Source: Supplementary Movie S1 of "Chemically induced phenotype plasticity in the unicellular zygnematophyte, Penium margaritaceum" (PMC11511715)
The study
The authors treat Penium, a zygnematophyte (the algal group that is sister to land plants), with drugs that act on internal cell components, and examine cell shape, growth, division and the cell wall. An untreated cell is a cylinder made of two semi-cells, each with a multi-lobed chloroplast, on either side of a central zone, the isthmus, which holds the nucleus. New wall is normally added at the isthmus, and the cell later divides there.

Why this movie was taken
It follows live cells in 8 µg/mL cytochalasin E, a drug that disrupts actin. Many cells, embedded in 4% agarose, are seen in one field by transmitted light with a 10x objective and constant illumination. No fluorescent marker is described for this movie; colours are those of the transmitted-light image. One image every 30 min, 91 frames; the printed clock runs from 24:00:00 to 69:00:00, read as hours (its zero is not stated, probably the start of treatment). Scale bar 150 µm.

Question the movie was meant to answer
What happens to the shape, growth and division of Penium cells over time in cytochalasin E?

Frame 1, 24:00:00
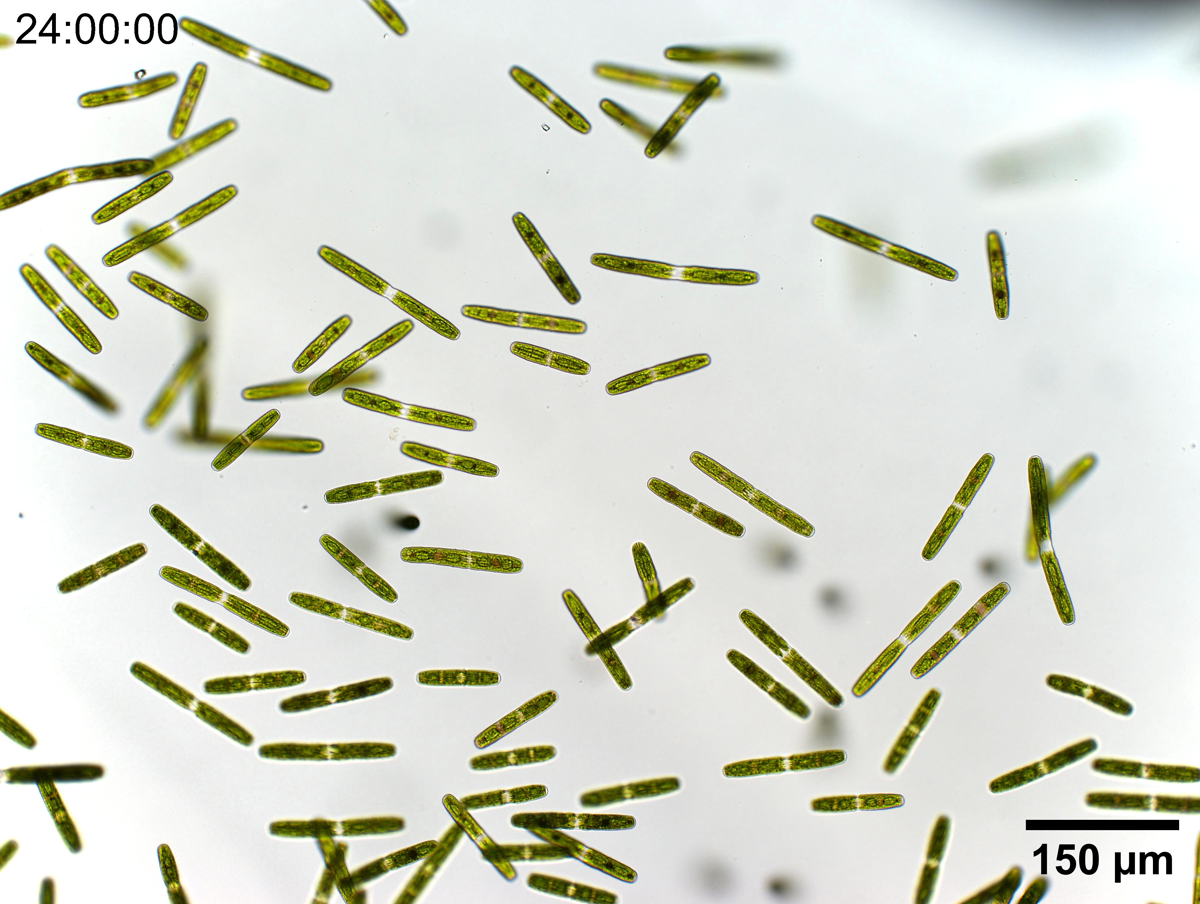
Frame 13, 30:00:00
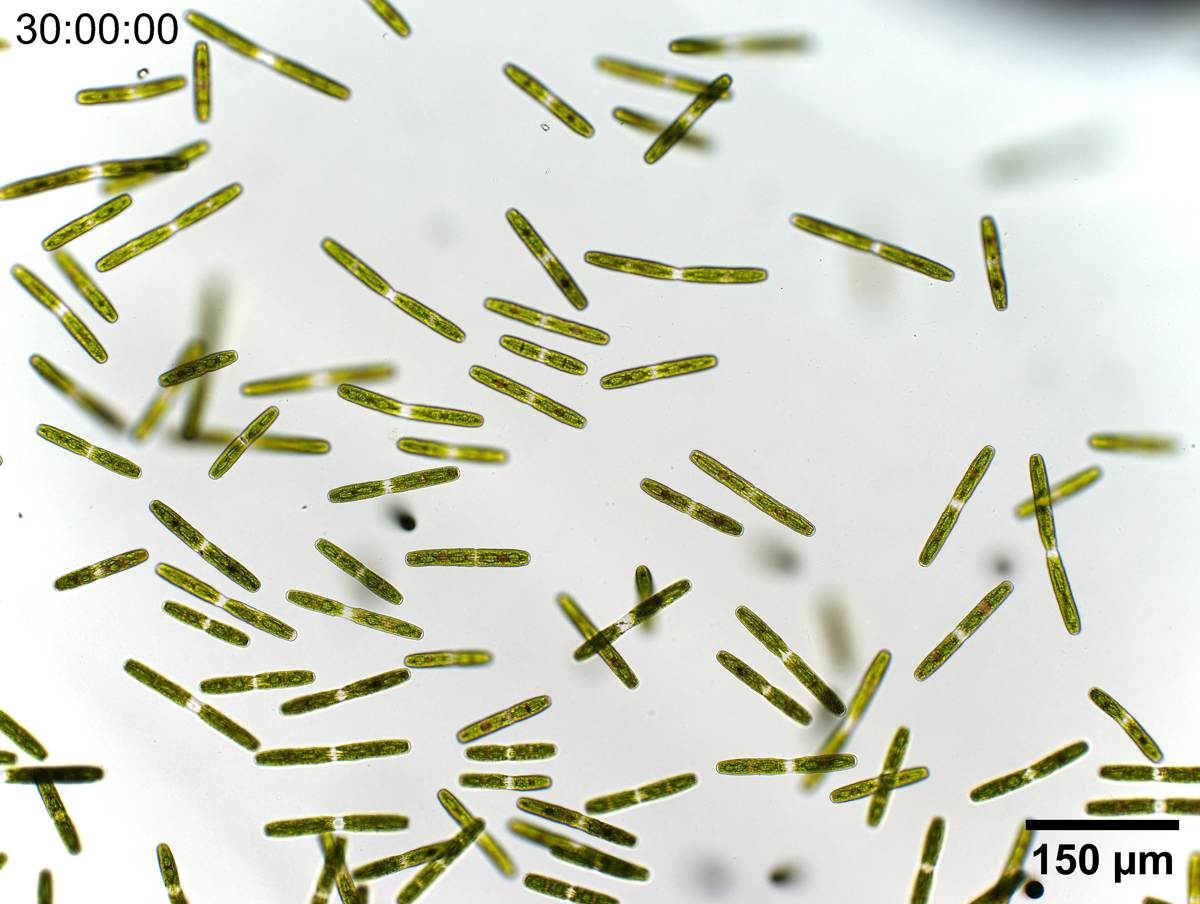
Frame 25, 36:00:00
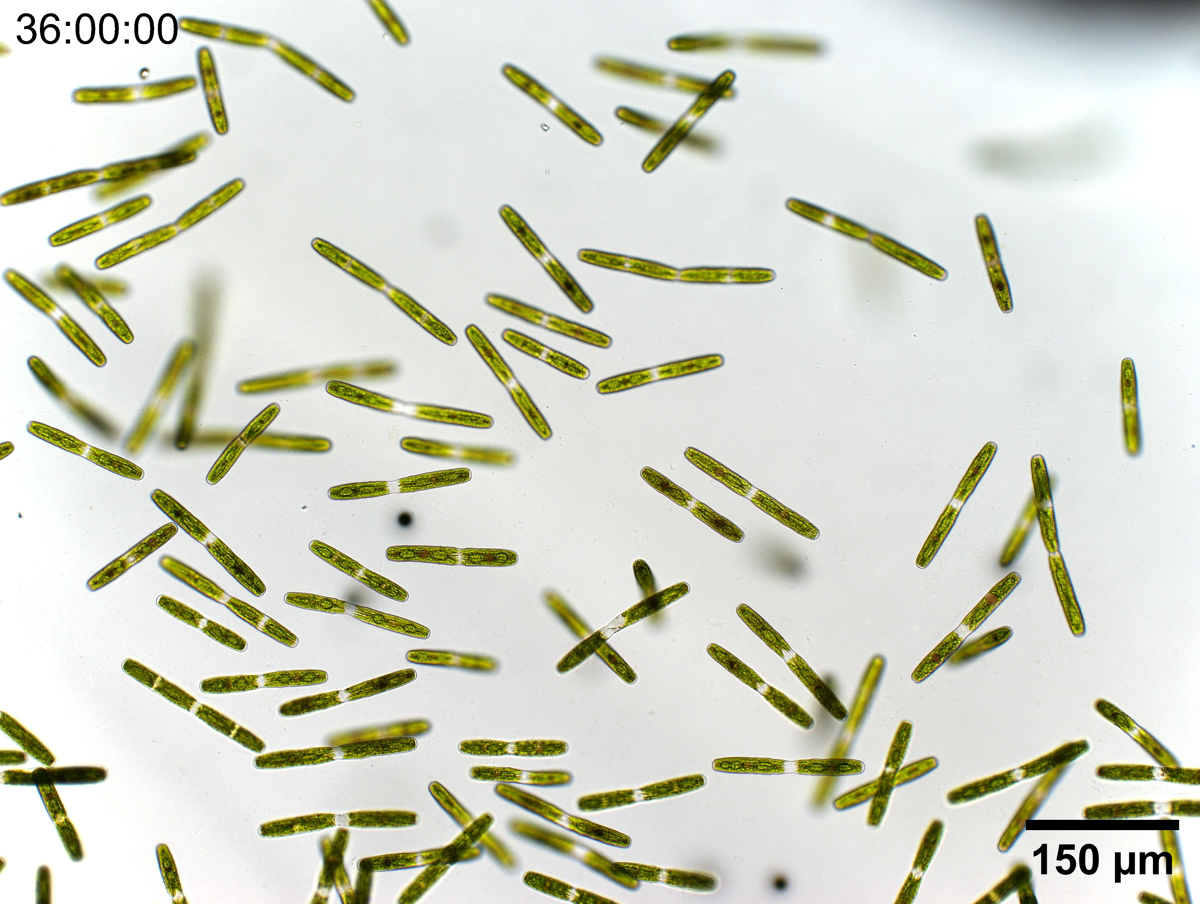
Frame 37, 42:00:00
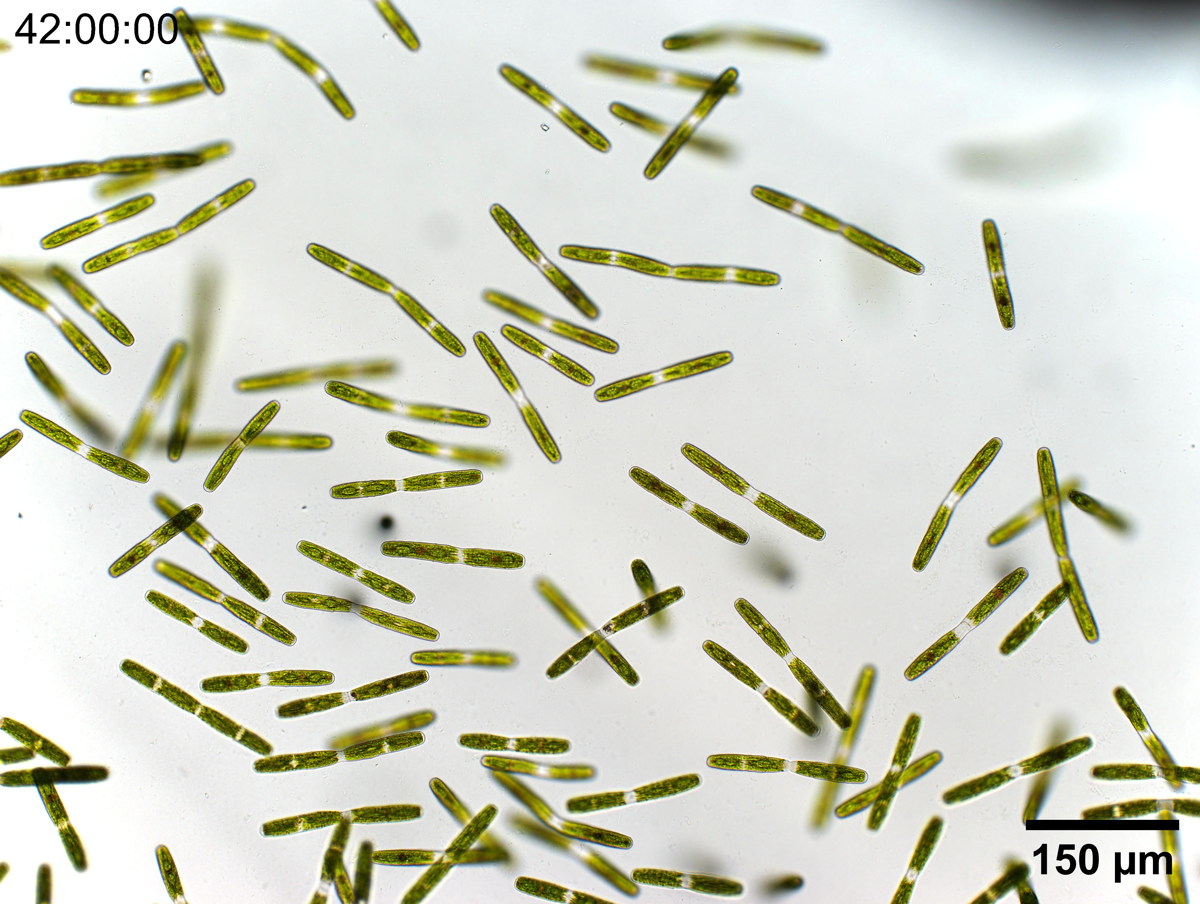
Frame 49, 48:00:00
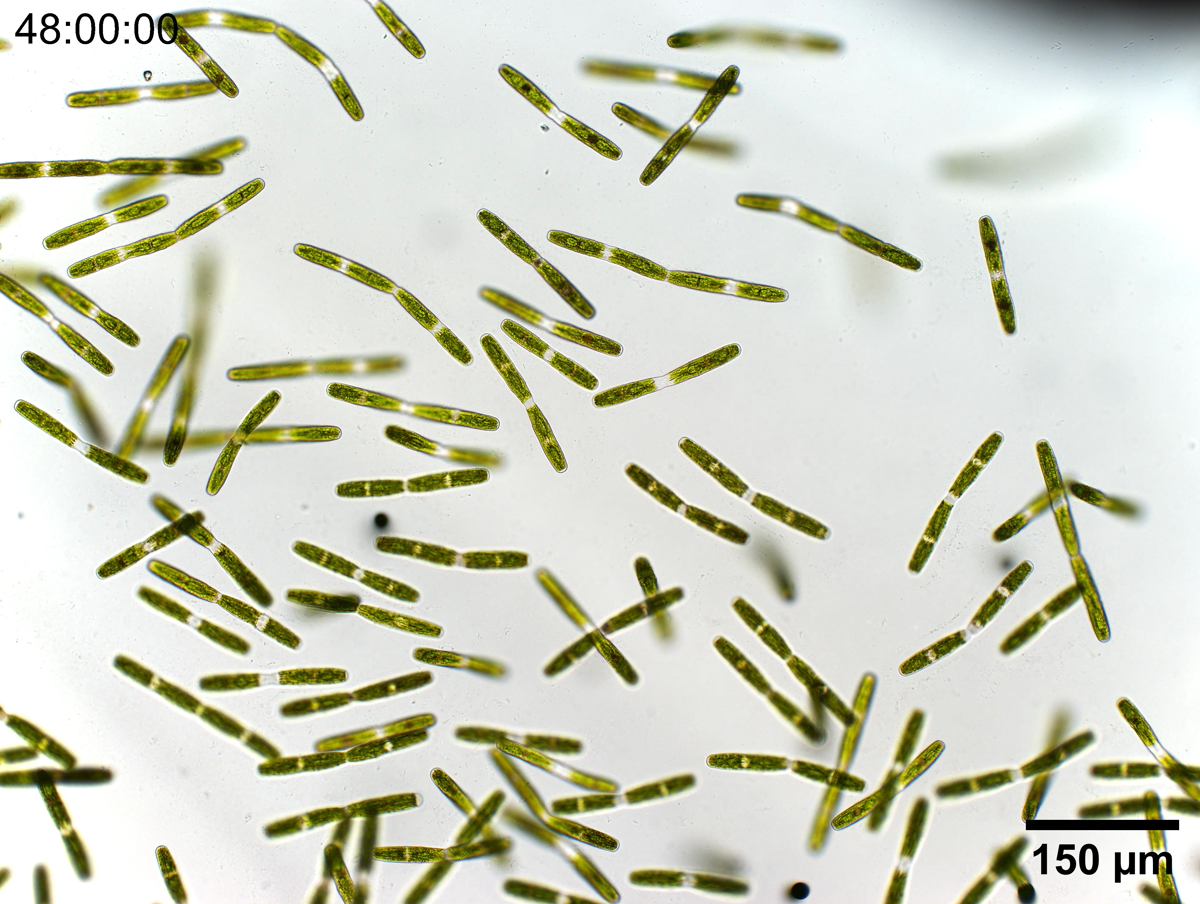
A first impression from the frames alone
A cell that starts with a dark line across its isthmus later opens on one side, bends, and keeps a small dark projection at the junction. Seen: at 24 h this short cell (roughly 80 µm) already has a thin dark line across its middle, unlike the plain pale isthmuses of its neighbours. The line stays for about 20 h while the cell lengthens modestly. From about 45-47 h the cell bends at the line. A pale zone then opens mostly on one side of the junction, and a small dark projection at the edge of the junction persists to 69 h. Inference: the line could be a cross-wall or wall thickening made before the movie began, and the projection a torn rim or flap of older wall, or a lump of mis-secreted wall. This would be a different fate from the waisted pairs: growth beside a blocked septum, with the wall yielding on one side. Known from other work: new wall is normally added symmetrically at the isthmus. The notes do not describe this cell.

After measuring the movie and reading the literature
Dark bar at an algal cell's waist
In one alga under an actin drug, a dark bar lies across the waist for about 20 hours and a small dark stub later sticks out on the inside of a bend there, but the movie cannot show whether they are one thing, and material stuck to the cell is more likely than a torn cross-wall.

Penium adds new wall at its waist and normally divides there. Cytochalasin E stops the division but not the growth, so cells become chains of joined units. The question was whether one cell, marked by a dark line across its waist from the first frame, grows beside a blocked cross-wall that gives way on one side and leaves a flap.

Two things could not be tested: whether the dark body is inside or outside the cell, and whether the early bar and the later stub are one object. Whether the bar touches both walls was measured without a clear answer.

The bar and the stub are real, in one cell. The bar lies across the waist from 24 h to about 44.5 h; the stub is at the right edge of the junction from about 45.5 h to 69 h. No second case was seen in whole-field views at two time points or in the frames inspected of Movie S2.

The story in between needs correcting. The cell grew from about 85 to 118 px by 44.5 h and 130 px by 54.5 h, in both halves. The bend increased gradually from about 30 h to 21° at 46 h. The abrupt change of look at 45 h coincides with a focus change across the field. The pale zone lies on both sides at 50-55 h, partly hidden by a blurred cell behind; real widening of the lower side follows. New pale zones open in each half at about 56 h, the ordinary outcome. Bends of 10° or more occur in 13 of 41 objects at 56.5 h.

My preferred reading, inferred and only about 45% likely, is one body stuck to the old wall at the junction. A bar with one end outside the cell in frames 70-74 supports it, as does another cell with a dark body at its isthmus edge. Against it, the bar is exactly mid-cell, nearly full width at first, and darkest on the left while the stub is on the right. An internal feature, perhaps the nucleus, plus unrelated debris is about 30%; a torn cross-wall about 20%.

The paper reports pseudo-filaments, bent junctions and small inner ingrowths (Fig. 4E), but no external stub was found in its text passages, Figs 1-4 or Suppl. Figs 1, 2 and 4. Cytochalasin B gives the same filaments. I rate it low; a wall label, membrane dye or z-stack would decide.

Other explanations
1. Two unrelated things: an internal line or grey lens (possibly the nucleus flattened in the narrow isthmus; Fig. 1A puts the nucleus there), then debris at the edge. For: grey lens shape in frames 9-24, left-right mismatch, and the switch falls at the focus change. Against: same junction and lie, and a bar with stub in frames 70-74 after focus returned. About 30%.
2. Partial cross-wall or ingrowth present before the movie, later torn or everted. For: mid-cell position, nearly full width in frames 1-3, ingrowths described in Fig. 4E. Against: that ingrowth is about a micrometre and internal, the stub is several micrometres and outside; both halves keep growing. About 20%.
3. Focus artefact only: the stub persists through later focus changes. Below 5%.
4. The bar restrains the wall and causes the bend. Fits the stub being on the inside of the bend. But bends occur without a bar: automatic count of cells bent by 10° or more is 3 of 56 at 24 h, 10 of 52 at 48 h, 13 of 41 at 56.5 h, 14 of 38 at 65.5 h (some entries are crossing or edge artefacts). Not testable in one cell.

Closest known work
Nearest: PMC11511715 (source, opened). Same: drug, arrested cytokinesis, continued growth, bent junctions, small inner ingrowths. Different: no live history of one cell and no external projection. PMC7360812 (opened by keyword): cytochalasin B gives filaments of incompletely divided units with wall expansion continuing; no projection in passages read. PMC4844280 (opened by keyword): wall growth at the isthmus, cell plate and small furrow; background. PMC3904706 (abstract only): oryzalin swelling. Five searches found nothing closer. Left as new: only one cell's bar and stub, of unknown nature.

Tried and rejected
Colour threshold through the whole movie: merges with chloroplast or background cell, so size only from frames 1-15. Bar-spans-wall profiles, fixed and tilt-tolerant: inconclusive, right half of the bar not detected reliably. My earlier statement that the bar does not reach both walls is withdrawn for frames 1-3. Line fits for the bend fail in frames 76-88 and are biased in 1-6. Whole-field Laplacian did not show the frame-43 focus change; halo sign did. No drift beyond about 0.2 px between frames checked.

